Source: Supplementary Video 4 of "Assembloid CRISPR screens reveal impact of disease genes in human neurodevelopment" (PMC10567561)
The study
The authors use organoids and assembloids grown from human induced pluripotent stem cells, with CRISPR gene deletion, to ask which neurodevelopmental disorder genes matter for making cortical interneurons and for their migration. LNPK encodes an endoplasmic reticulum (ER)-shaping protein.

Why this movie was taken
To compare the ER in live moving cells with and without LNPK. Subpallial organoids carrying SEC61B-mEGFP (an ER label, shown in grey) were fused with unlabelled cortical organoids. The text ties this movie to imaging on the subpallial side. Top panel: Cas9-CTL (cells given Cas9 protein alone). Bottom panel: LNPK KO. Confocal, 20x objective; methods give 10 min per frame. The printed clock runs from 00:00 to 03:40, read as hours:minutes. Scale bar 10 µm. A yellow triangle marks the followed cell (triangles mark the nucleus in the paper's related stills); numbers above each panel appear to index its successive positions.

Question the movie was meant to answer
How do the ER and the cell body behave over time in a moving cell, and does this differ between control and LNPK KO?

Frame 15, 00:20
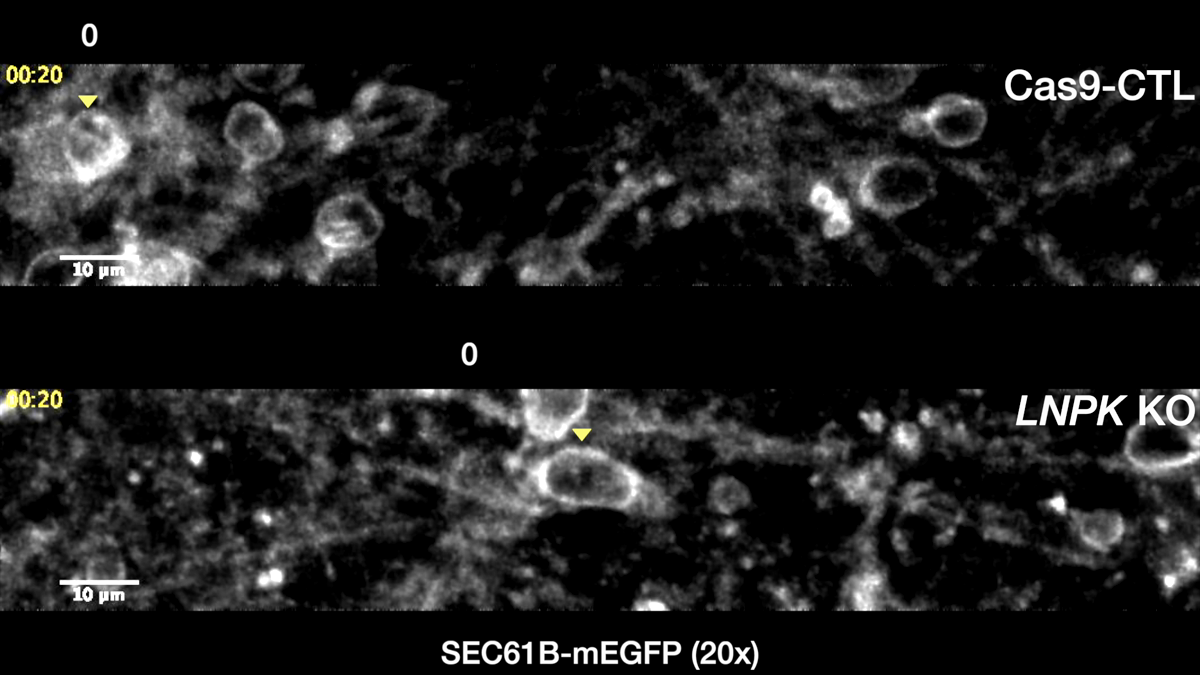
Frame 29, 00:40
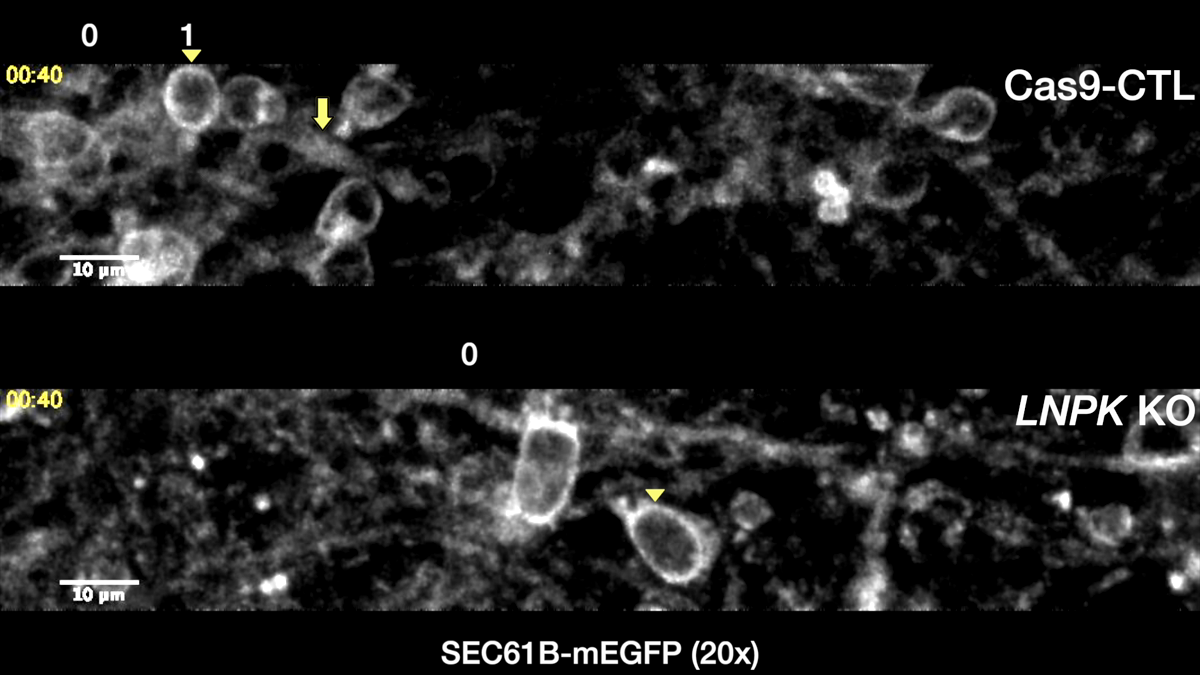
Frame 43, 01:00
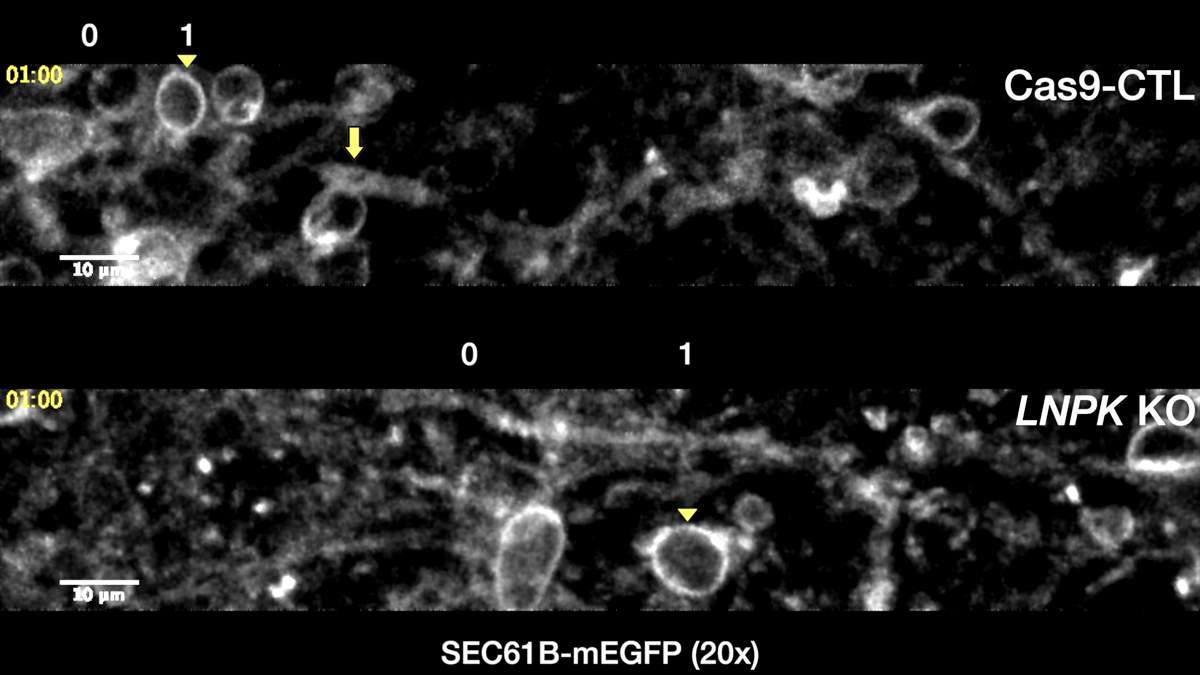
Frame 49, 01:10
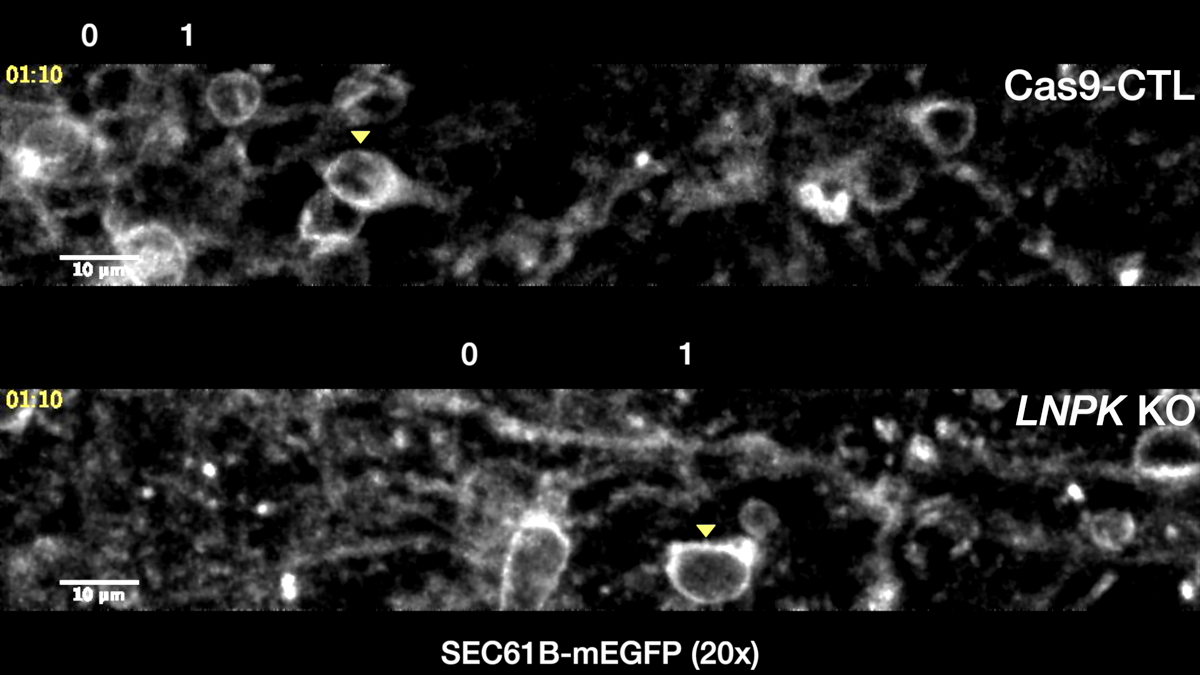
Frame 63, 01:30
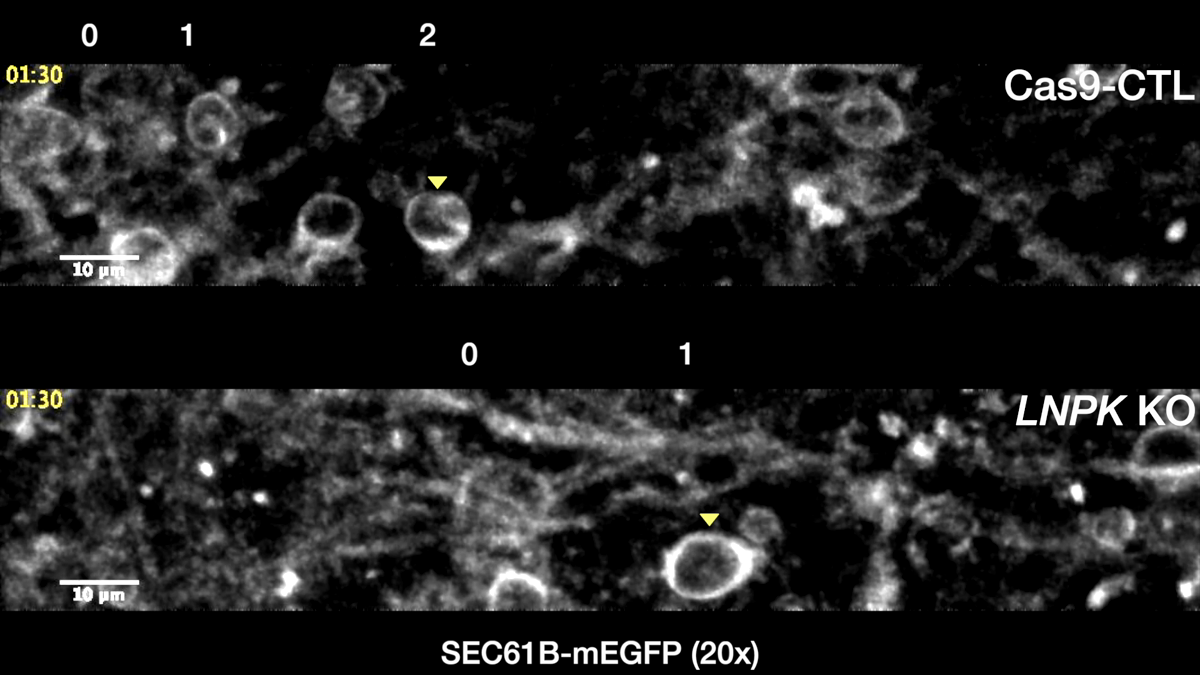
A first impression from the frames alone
Knockout ER lags behind the nucleus during jumps, while control ER leads. Seen: the knockout carries dense ER or a tail at the rear at 00:10, 00:30–00:40 and 01:40, a small rear knob at 01:50 and a trailing strand at 03:00. The control mainly shows ER ahead of its jumps, with a clear short tail only at 03:40. Known: lunapark stabilises ER three-way junctions. Inference: LNPK loss might do more than shorten forward reach. It could weaken forward loading so that ER is dragged by the nucleus, reversing the order of ER and nucleus. The control's transits fall between frames, so brief rear ER could be missed there.

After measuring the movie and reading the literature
Rear ER also occurs without LNPK knockout
The knockout cell carries some ER behind its nucleus as it moves, but just outside the nucleus it had more in front at 17 of 22 time points, and three selected cells without the deletion also show rear ER, so the movie does not show a reversed order of ER and nucleus.

What could not be tested comes first: many cells per genotype, rescue and faster sampling. The movie offers one marked cell per genotype, so mechanism is open.

Migrating interneurons move in jumps: ER usually runs ahead into the leading branch, then the nucleus follows. The first reader proposed that without LNPK the order flips and ER is dragged behind.

The rear ER is partly real. The knockout cell has a rear crescent at 00:10, a rear knob and tail at 00:30-00:40, a bright rear end at 01:40 and a rear knob at 01:50. A second, unmarked knockout cell has a rear cap by eye. The 03:00 'strand' stays in place while the cell leaves, and is probably background.

The reversal is not supported. The knockout cell also loads ER in front, most strikingly at 01:50. Just outside the nucleus, front exceeded rear at 17 of 22 knockout time points and 14 of 16 control points. Matched by phase, front exceeded rear before a step in 8 of 9 knockout and 4 of 4 control points, and after a step in 6 of 9 and 4 of 4.

Some results go against calling this wholly ordinary. Knockout front bias was lower than control in all 12 settings. On the nuclear rim after a step, the knockout was front-heavy in only 3 of 9 points (means 122 front, 126 rear) and the control in 3 of 4 (142, 97). The matched control shows almost no rear excess. A modest knockout shift therefore stays possible (about 15%).

But rear ER is not confined to knockouts. Three of three selected examples not described as knockout show it: Video 3, for five consecutive time points (rear/front 154/117 to 95/41) and later with a separate ER packet advancing ahead; the starred unedited cell of Fig. 4b, 'aggregation of ER signal at the rear of the soma'; and the unedited cell of Extended Data Fig. 8b with ER 'left behind'. These show occurrence, not frequency, and Video 3 is not the matched Cas9 control.

The source therefore already reports rear ER, and reports the knockout effect as fewer cells with forward displacement. Extended Data Fig. 10d appears to show these two cells, with no displacement detected in the knockout. Scoring concerned only the leading branch, so rear ER by genotype is not printed; five searches found none elsewhere.

Conclusion: rear ER can occur with or without LNPK, and this knockout cell looks rear-heavy mainly because its long forward packet is missing (about 70%, inference). Sampling alone: about 10%; larger control jumps hide transits. True reversal: about 5%.

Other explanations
(1) Quantitative rise in rear ER in KO, without reversal: about 15%. For: rear mean 39 vs 25; post-step ring 126 rear vs 122 front in KO, 97 vs 142 in control; rear cap in a second KO cell. Against: one marked cell per genotype, KO cell larger (traced inner area about 40-50 vs 21-30 um2) and brighter, bright neighbours behind it early, rear ER also in 3 cells without the deletion. (2) ER dragged by the nucleus, order reversed: about 5%. For: rear-bright, front-dim soma at 01:40 (ring 55/120), rear tails at 00:30-00:40. Against: front > rear before steps in 8 of 9 and after steps in 6 of 9; bright front swelling at 01:50. (3) Sampling and display as the sole cause: about 10%. The control jumps 14-28 um within one or two 10-min steps, the KO mostly 3-11 um per tracked segment, so the KO is more often caught mid-transit; clipping and neuropil add to this. The 03:00 strand belongs here.

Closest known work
Nearest, opened: PMC10567561 (source). Same label, and apparently the same two cells; it reports reduced forward displacement in KO and rear or left-behind ER in unedited cells. Left over: only a front/rear comparison by genotype, which one cell each cannot settle. PMC7195445 (opened in passages): frontally biased ER in migrating cells shapes nuclear front-rear polarity; RPE1 cells and myoblasts, no LNPK. PMC10546953 (opened by keyword): patient phenotype; no matching passage on migration. Abstract openings only: PMC9120458 (ER remodelling and Climp-63 affect nuclear positioning in a wound assay), PMC4289176 (myosin II positions the Golgi before nucleokinesis in granule neurons), PMC5021524 (Lnp affects abundance of three-way junctions). Five searches gave no paper on rear ER in LNPK-deficient migrating neurons.

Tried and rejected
The first polar measure traced the inner edge of the ring and failed at KO 01:40 and 02:00; replaced by a ring-peak version over 12 settings, with 01:40 excluded, then restored with a hand-fitted ellipse in a phase-matched test. Control 00:00, 03:00 and 03:30 were omitted for poor nuclear tracing, and 00:30-01:00 lose the rear sector in the direction-aligned version, so control steps are few (4 usable). Fixed-box intensity at the strand was contaminated by the passing cell and not used. Video 3 centres and axis were set by hand; its cap is seen mostly between jumps, and points after 01:50 were not used because the axis turns. The second KO cell was judged by eye only.

